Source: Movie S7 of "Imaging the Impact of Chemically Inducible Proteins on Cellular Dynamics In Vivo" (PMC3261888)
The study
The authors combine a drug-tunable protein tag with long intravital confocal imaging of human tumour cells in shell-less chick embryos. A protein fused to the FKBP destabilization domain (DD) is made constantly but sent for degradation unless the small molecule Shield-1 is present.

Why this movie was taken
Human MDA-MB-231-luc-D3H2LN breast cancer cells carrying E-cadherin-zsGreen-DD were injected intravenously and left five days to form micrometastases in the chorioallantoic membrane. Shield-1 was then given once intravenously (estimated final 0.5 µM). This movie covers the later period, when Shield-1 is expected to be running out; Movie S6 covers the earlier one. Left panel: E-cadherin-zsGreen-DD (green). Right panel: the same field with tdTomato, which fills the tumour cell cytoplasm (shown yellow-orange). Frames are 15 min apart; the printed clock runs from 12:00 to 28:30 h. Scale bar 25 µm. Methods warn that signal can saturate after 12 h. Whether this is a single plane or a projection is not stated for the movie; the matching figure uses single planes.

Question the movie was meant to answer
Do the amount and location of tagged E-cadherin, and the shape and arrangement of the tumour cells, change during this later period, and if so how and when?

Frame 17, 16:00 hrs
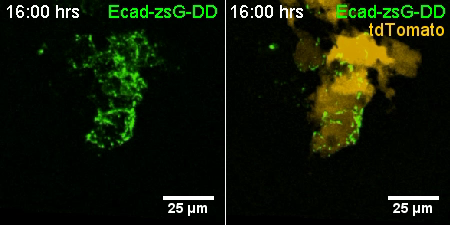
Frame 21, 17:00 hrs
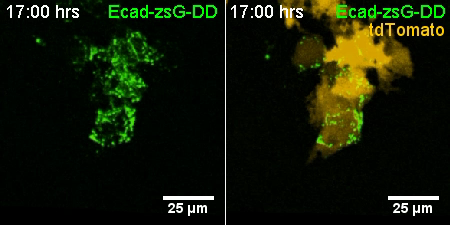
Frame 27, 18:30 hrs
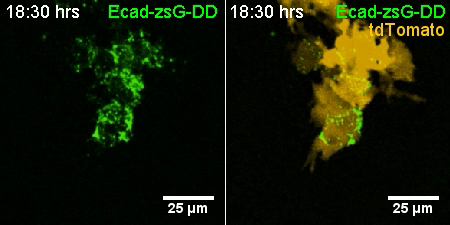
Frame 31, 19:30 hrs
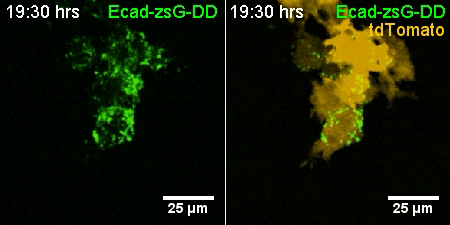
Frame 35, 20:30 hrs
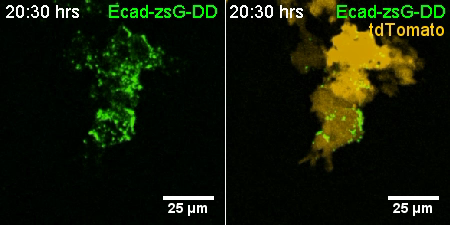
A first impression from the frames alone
The E-cadherin clump at the root of the protrusion may be a junction with a hidden, E-cadherin-poor cell. Seen: from about 16:00 to 24:30 a basal process carries tdTomato but almost no tagged receptor. At its root E-cadherin forms a lasting clump that becomes a straight oblique streak at about 21:30-22:45. After the change of view (overlay at 25:00) the rounded, E-cadherin-outlined cell is clearly separate from a lacy, E-cadherin-poor cell that bears the prongs, and by 28:00 a thin receptor line runs between them. Inference: the streak may have been the edge-on border of two cells rather than a cluster held back inside one protruding cell. This would replace the reading that a cell protrudes from its own E-cadherin-free edge with one in which a low-expressing cell protrudes and a high-expressing neighbour stays compact.

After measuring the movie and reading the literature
Adhesion bar beside protrusion: cell border not proven
In one tumour cell colony a lasting bar of the adhesion protein E-cadherin sits where prongs begin, and an adhesion-poor spread cell is seen there later, but these images cannot show that the bar was the border between two cells.

The test that would settle this finding, tracing both cell bodies through the original stacks, cannot be run on a maximum projection. Two substitutes were run and neither decides it.

At the bottom of one micrometastasis, a prong-bearing process leaves the lowest E-cadherin-rich cell. The clump at its root is real: it is present in 17 of 17 odd frames from 16:00 to 24:00 and oblique in 13. It already forms a bar of 10.8 x 4.3 um at 16:30, so it is older than the reported 21:30. It follows a cluster at the free corner. The process is E-cadherin-poor in 17 of 17 frames, 3.4-7.8 times dimmer than the body, but not empty.

The view then changes, in the green panel at frame 51 and in the overlay at frame 53. Afterwards a rounded body has 1.6-2.2 times the E-cadherin of a lacy one in 8 of 8 frames, with a tdTomato gap between them in 6 of 6. Single-plane Fig 7D at 28 h shows the same pair. A second, E-cadherin-poor cell is therefore likely in the late view. But the bodies merge lower down and the rounded one has short prongs too, so the neat division into a protruding low cell and a compact high cell is not supported.

Was the earlier bar their border? For: in Movie S6 two bodies at this base share an E-cadherin line, with unequal tdTomato across it in 5 of 5 frames. At the streak itself, bleed-corrected tdTomato shows a weak dip and a brighter process side in 6 of 6 frames; this counts against my own preferred reading, though the top-border control is not dependable. Against: the S6 lower-left body is itself edged with E-cadherin, and by eye its line continues elsewhere than the streak. Registration over the view change places the streak on no later border in 5 of 5 pairings, while 2 of 2 controls do better. In single-plane Fig 7D at 21 h the bar lies on the cell's flank, and tdTomato runs to the prongs through a gap in the outline below it.

I put a flank plaque of the protruding cell at about 45% and a two-cell junction at about 40%. Seen are the bar, its persistence, the poor process and the later pair. Untested are ownership, cause and any effect on protrusion. The nearest opened work, PMC4514802, already shows large side junctions with only dots in protrusions. What remains is one possible in vivo example without a repeat, and a caution that the apparent reshaping at 24:30-25:00 coincides with a change of view.

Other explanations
1. First reader: bar = junction with a hidden E-cadherin-poor cell that owns the prongs (about 40%). FOR: lacy cell present later in the movie (6 of 6 frames with a gap) and in single-plane Fig 7D at 28 h; two bodies with a shared line at this base in S6, where tdTomato differs across the line in 5 of 5 frames (ratio 1.3-2.4); straight bar in one plane at 21 h; weak tdTomato dip and step at the bar in 6 of 6 frames. AGAINST: the S6 lower-left body is itself edged with E-cadherin; by eye the S6 line continues as the inner horizontal bar, not the streak; after registering the rest of the cell over the view change, the streak matches no later border in 5 of 5 pairings (rank 0.33-0.63 among nearby offsets; 2 of 2 controls 0.81-0.90). That test is weak because the view itself changed.
2. Dots from different depths aligned by projection (about 10%). AGAINST: bar present in a published single plane.
3. Saturation, display scaling or compression made the bar (about 5%). AGAINST: mean 115-148 of 255 over frames 17-49, persists in 17 of 17 frames.
Separate question, whether the lacy body is a second cell at all: likely (about 75%); the alternative is a basal lamella of the rounded cell exposed by refocus, supported by the merging below the gap.

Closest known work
PMC4514802 (opened, passages) is nearest: in transformed IAR cells GFP-E-cadherin forms short-lived dots in protrusions and larger stable junctions at the sides and rear. Same layout; differs in 2D culture, constitutive E-cadherin and a known two-colour neighbour. What is left as new is only a possible example during Shield-1 washout in vivo, n = 1.
PMC3261888 (source, opened): same colony, junction loss and a chimera-negative invasive cell beside expressing cells; does not discuss this bar or pair.
PMC2656544 (opened, passages): inducible E-cadherin in MDA-MB-231 gives epithelium-like clusters with junctional E-cadherin; nothing on ownership of protrusions.
PMC8265563 and PMC7588466 (search openings only): adherens junctions in collective migration; E-cadherin focusing blebs in zebrafish germ cells.

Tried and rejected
Free-search registration over the view change locked on to another cell; restricted search with controls gave no streak match. My first uncorrected claim of no tdTomato gap or step at the streak was too strong: the bleed-corrected repeat shows a weak, indecisive dip and step. The S6 diagonal as ancestor of the streak: by-eye tracing favours the corner cluster. Projection status unknown: the legend says maximum projection. Six literature searches showed no direct match among the titles and openings returned.

